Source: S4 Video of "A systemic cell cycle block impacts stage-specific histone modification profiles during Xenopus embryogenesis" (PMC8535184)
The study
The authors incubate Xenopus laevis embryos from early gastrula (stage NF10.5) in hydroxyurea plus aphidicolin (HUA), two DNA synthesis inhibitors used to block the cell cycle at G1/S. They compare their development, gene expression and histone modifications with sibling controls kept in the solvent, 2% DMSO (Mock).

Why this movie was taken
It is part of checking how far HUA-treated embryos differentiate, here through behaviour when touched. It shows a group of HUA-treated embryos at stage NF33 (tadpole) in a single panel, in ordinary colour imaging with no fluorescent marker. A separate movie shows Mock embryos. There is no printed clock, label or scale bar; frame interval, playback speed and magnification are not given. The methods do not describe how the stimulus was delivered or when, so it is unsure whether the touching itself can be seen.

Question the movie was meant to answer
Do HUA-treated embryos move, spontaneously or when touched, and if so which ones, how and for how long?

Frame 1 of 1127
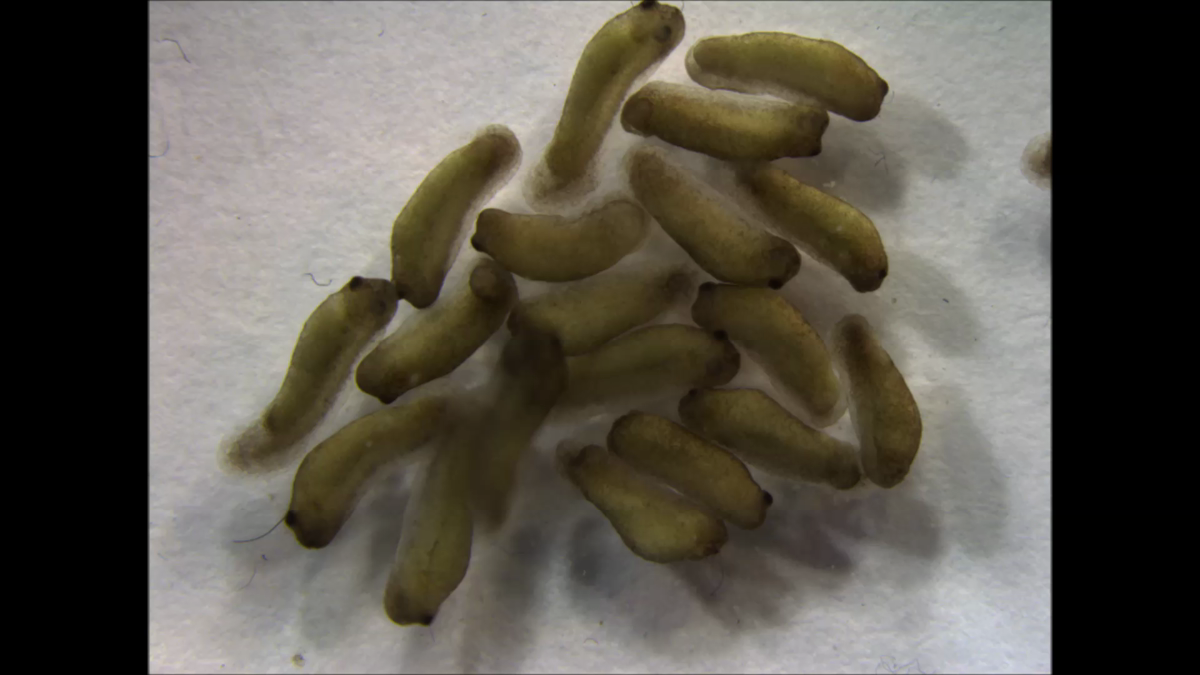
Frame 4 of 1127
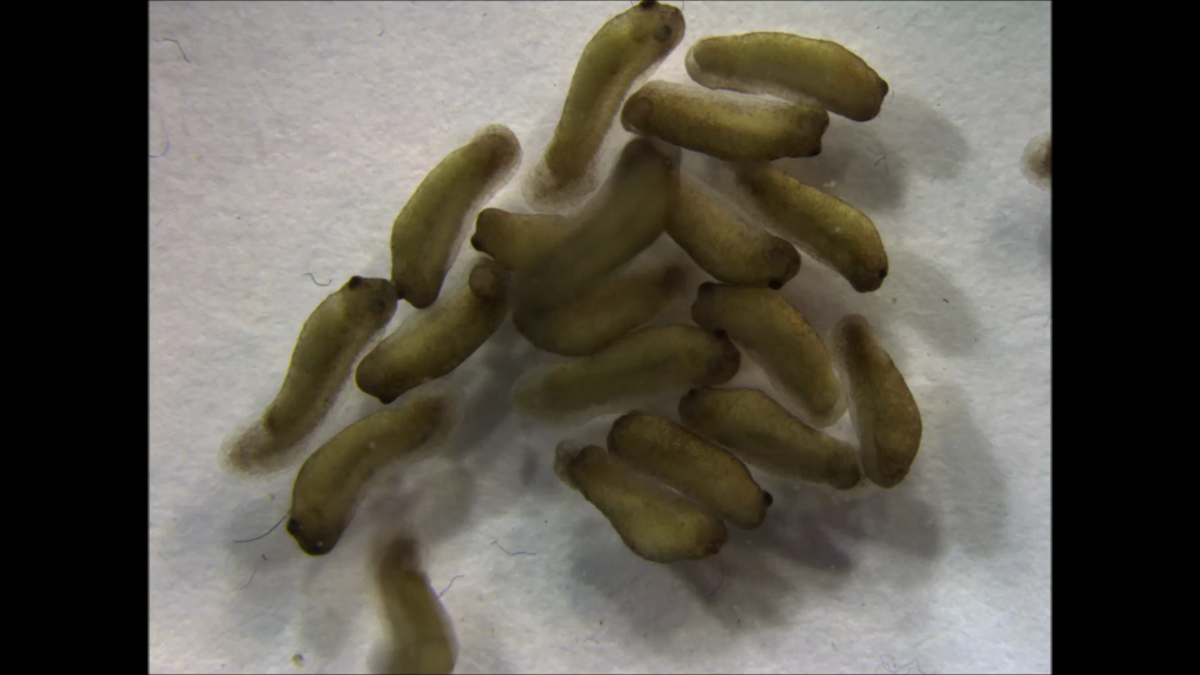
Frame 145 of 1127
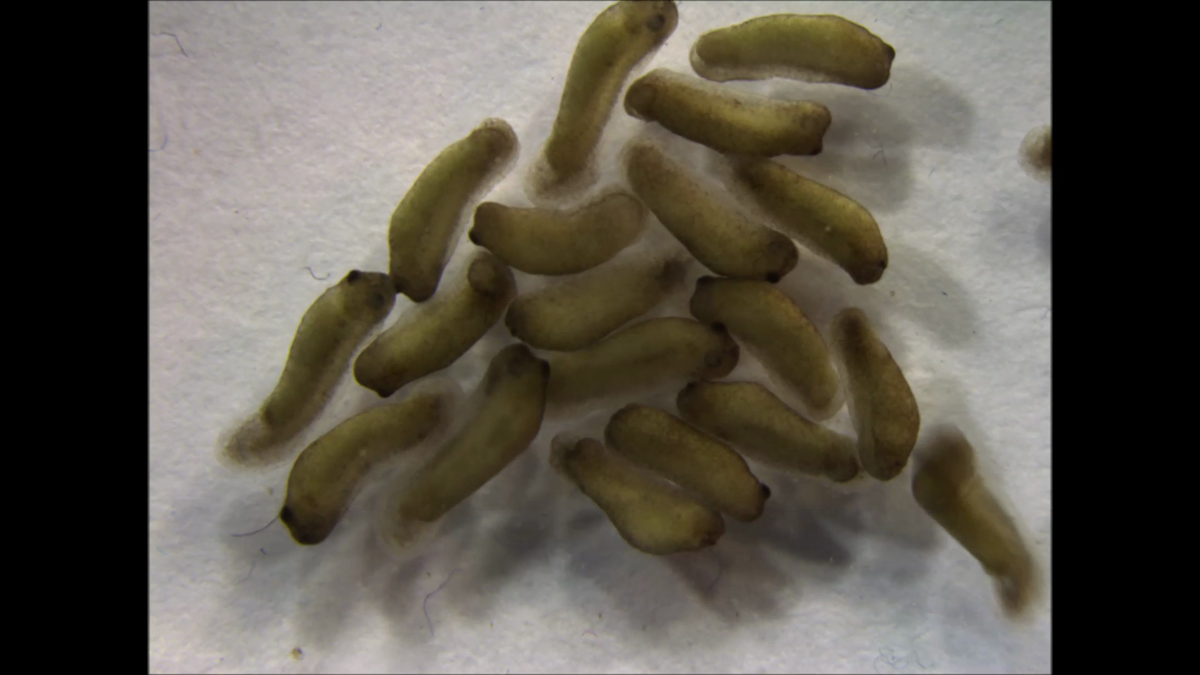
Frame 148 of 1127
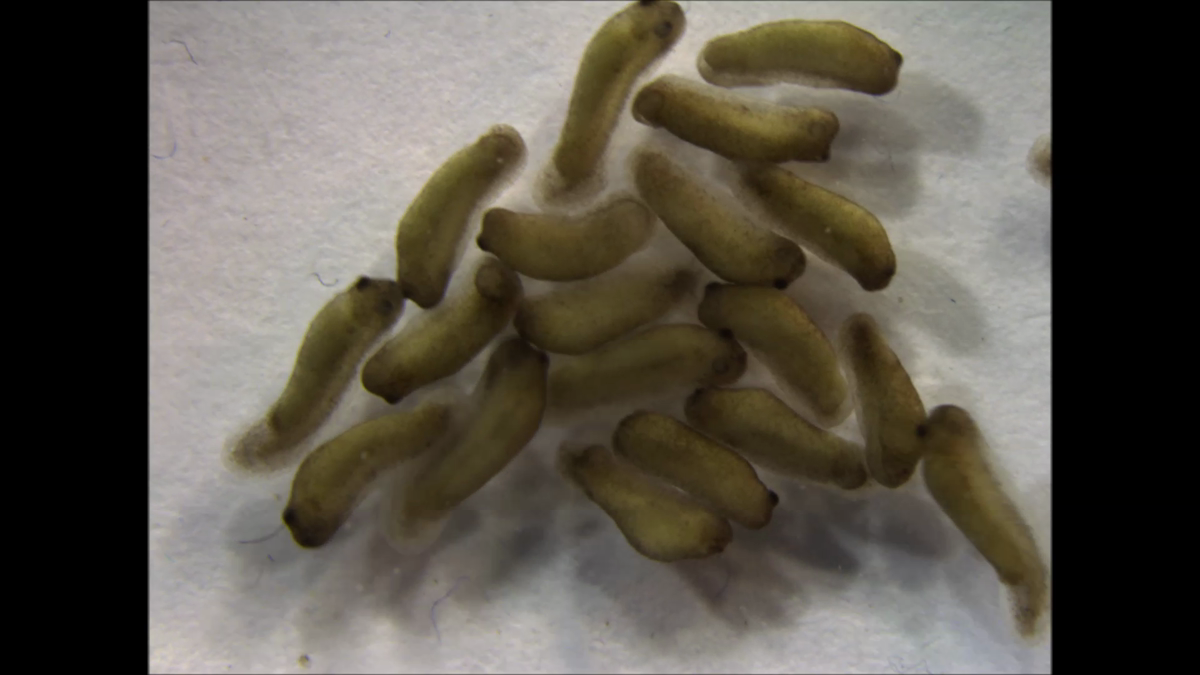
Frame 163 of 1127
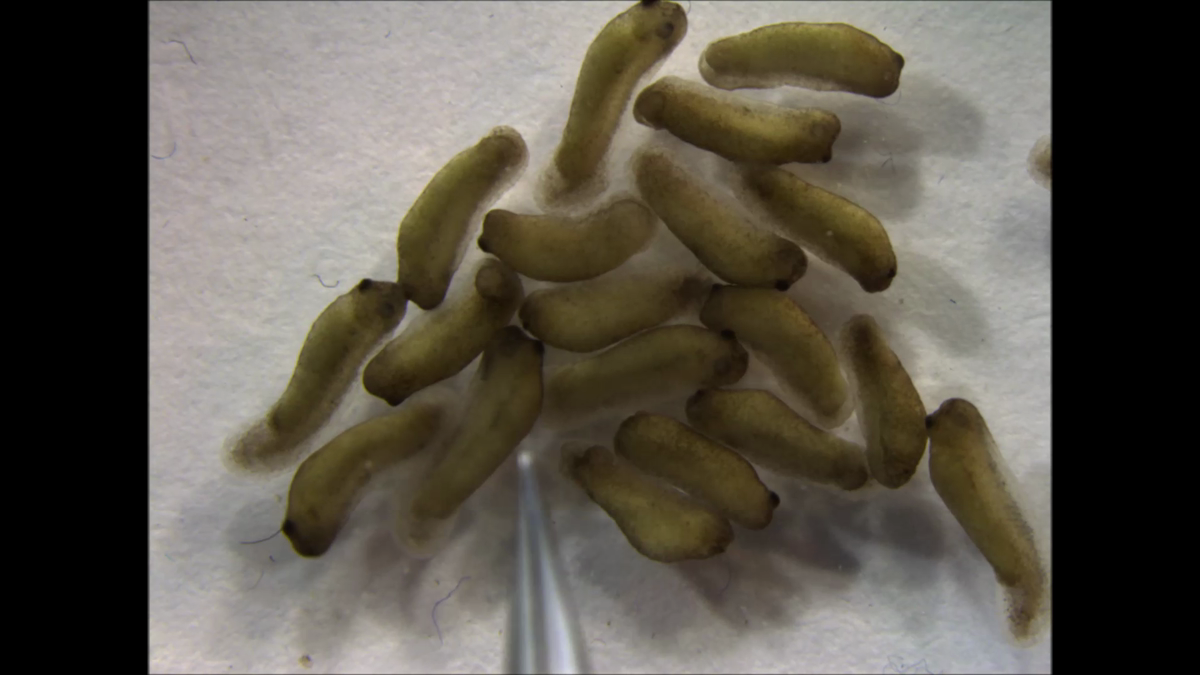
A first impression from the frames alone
Motor output falls into tiers: silent, flexion only, or full swimming. Frames: the central embryo curls twice (about 203 and 221), the partly hidden embryo arches twice (about 391 and 683) and a neighbour makes a near-U (about 393), all ending in place. Only two animals clearly travel, and one bends to both sides near 939 to 984. Most show nothing. Established knowledge: normal Xenopus embryos first flex when touched and acquire sustained alternating swimming later. Inference: siblings of the same age may have stopped at different steps of locomotor maturation, with flexion-only embryos having muscle and sensory drive but lacking what sustains alternation. Differences in how completely the block took hold could also cause this.

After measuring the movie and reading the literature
Arrested tadpoles lie still, bend or swim
Among about 20 frog tadpoles grown without cell division, two swam, one was clearly seen only to bend and most stayed still when prodded, but a swimmer also gave a short bend-and-stop and untreated tadpoles varied too, so the movie does not show siblings stuck at fixed stages of movement development.

The needed tests, equal touches repeated on isolated embryos and a maturity measure for each, cannot be run on this movie. The cause of the differences is therefore untested; what follows is what can be seen.

Embryos that stop dividing at gastrulation still build muscle and nerve, and the paper films them being prodded. The reader saw three ranks, silent, flexion only and swimming, and proposed that siblings stopped at different steps of locomotor maturation.

The ends of the range are real. Of about 20 embryos, two travel, and one animal bends side to side and leaves at 939-997. With no forceps in view about 1% of pixels change, against 29% while swimmers pass. The middle rank is thin: 1 of 3 named embryos is confirmed. It curls and stays (chord/arc 0.99, 0.53, 0.97). The neighbour's U at 393 is its resting arch (0.95, 0.92, 0.95), moved along with others by the forceps. The arch at 683 lies in an image warped by the forceps' meniscus. A third embryo hooked at 445-467 is undecided.

Swimmers also give short bends. Animal A swims in at 119-145, then at 527 folds into a U (1.00 to 0.37) and stops about half a body length away. B coils at 731-735 and stops 0.6 body length away. The animal leaving at 939 is probably A, but a splice at 569-571 intervenes and neighbour E is possible. In Mock, 4 of 7 inspected contacts gave swimming, 1 a short relocation and 2 little or nothing. Normal hatchlings have a flexion reflex and a variable threshold for swimming, so one uncalibrated touch cannot rank an animal.

Several results go against this reading. A and B moved further than E (0.14 body length), and neighbours may have blocked a swim. E never swam in 2-3 stimulations, so a lasting limit in E remains possible; A's variability does not exclude it. Several HUA embryos were pushed repeatedly without a clear bend, and Mock has no such still majority. Malformation or poor health may explain this: movers look longer and finned, and HUA survival is about 38% at NF32. That is inference.

The paper already states that HUA tadpoles twitch and that some mount a flight response. Only the counts and one animal's change of response are left as new. The observation is partly confirmed; the maturation reading is not supported, though not excluded for the single flexing embryo.

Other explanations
R1, siblings stopped at different locomotor steps (reader), about 0.1: for, normal embryos flex before they swim, and E only flexed; against, the middle step rests on 1 embryo with 2-3 stimulations while lying among neighbours, and swimmers also give short bends. No stage or circuit measure exists.
R2, graded damage or poor health, about 0.45 as an added cause of the still group (not exclusive with the best explanation): for, A, B and E look longer and finned, HUA survival is about 38% at NF32 and actc1 is variable; against, morphology was not scored blind and no viability measure exists.
R3, passive drag and meniscus distortion: accounts for most or all of the cited 391-393 and 683 events (about 0.85); not for E 221, A 527 or B 731.
R4, crowding, fatigue or habituation shortening swims, about 0.25 as a contributor: neighbours do surround A, B and E; untested.

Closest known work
Nearest: PMC8535184 (source, opened by passages): same animals, reports twitching and flight in some. Left as new: only the counts, the still majority and the swim-then-bend of animal A, all small-number description.
PMC6292811 (opened by passages): normal hatchling Xenopus, touch starts swimming by a variable threshold process, with a separate flexion reflex. Same: a stimulus may or may not give swimming. Differs: no HUA, electrical stimulus of set strength.
PMC13144160 (opened by passages): HUA in Xenopus gastrulation, patterning; no behavioural test in the passages searched; cites Harris & Hartenstein 1991.
PMC8699619, PMC4594238: search listing only. Harris & Hartenstein 1991 (Neuron) not read; it may hold behavioural notes.

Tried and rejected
Frame-difference trace: finds splices and repeats, not usable as a motion score with forceps in view. Quiet-window motion maps: no hidden twitching in two short windows, but small twitches may be missed. Active bend at 391-393 and 683: not separable from drag and meniscus distortion. Hook of the partly hidden embryo at 445-467, draped under E after a forceps sweep, straightens slowly: undecided, probably passive; if active it would be a second flexion-only embryo, against my count of one. Per-embryo touch count not made: contact height cannot be judged from one view, so 'silent to touch' is unproven for embryos never clearly pushed.

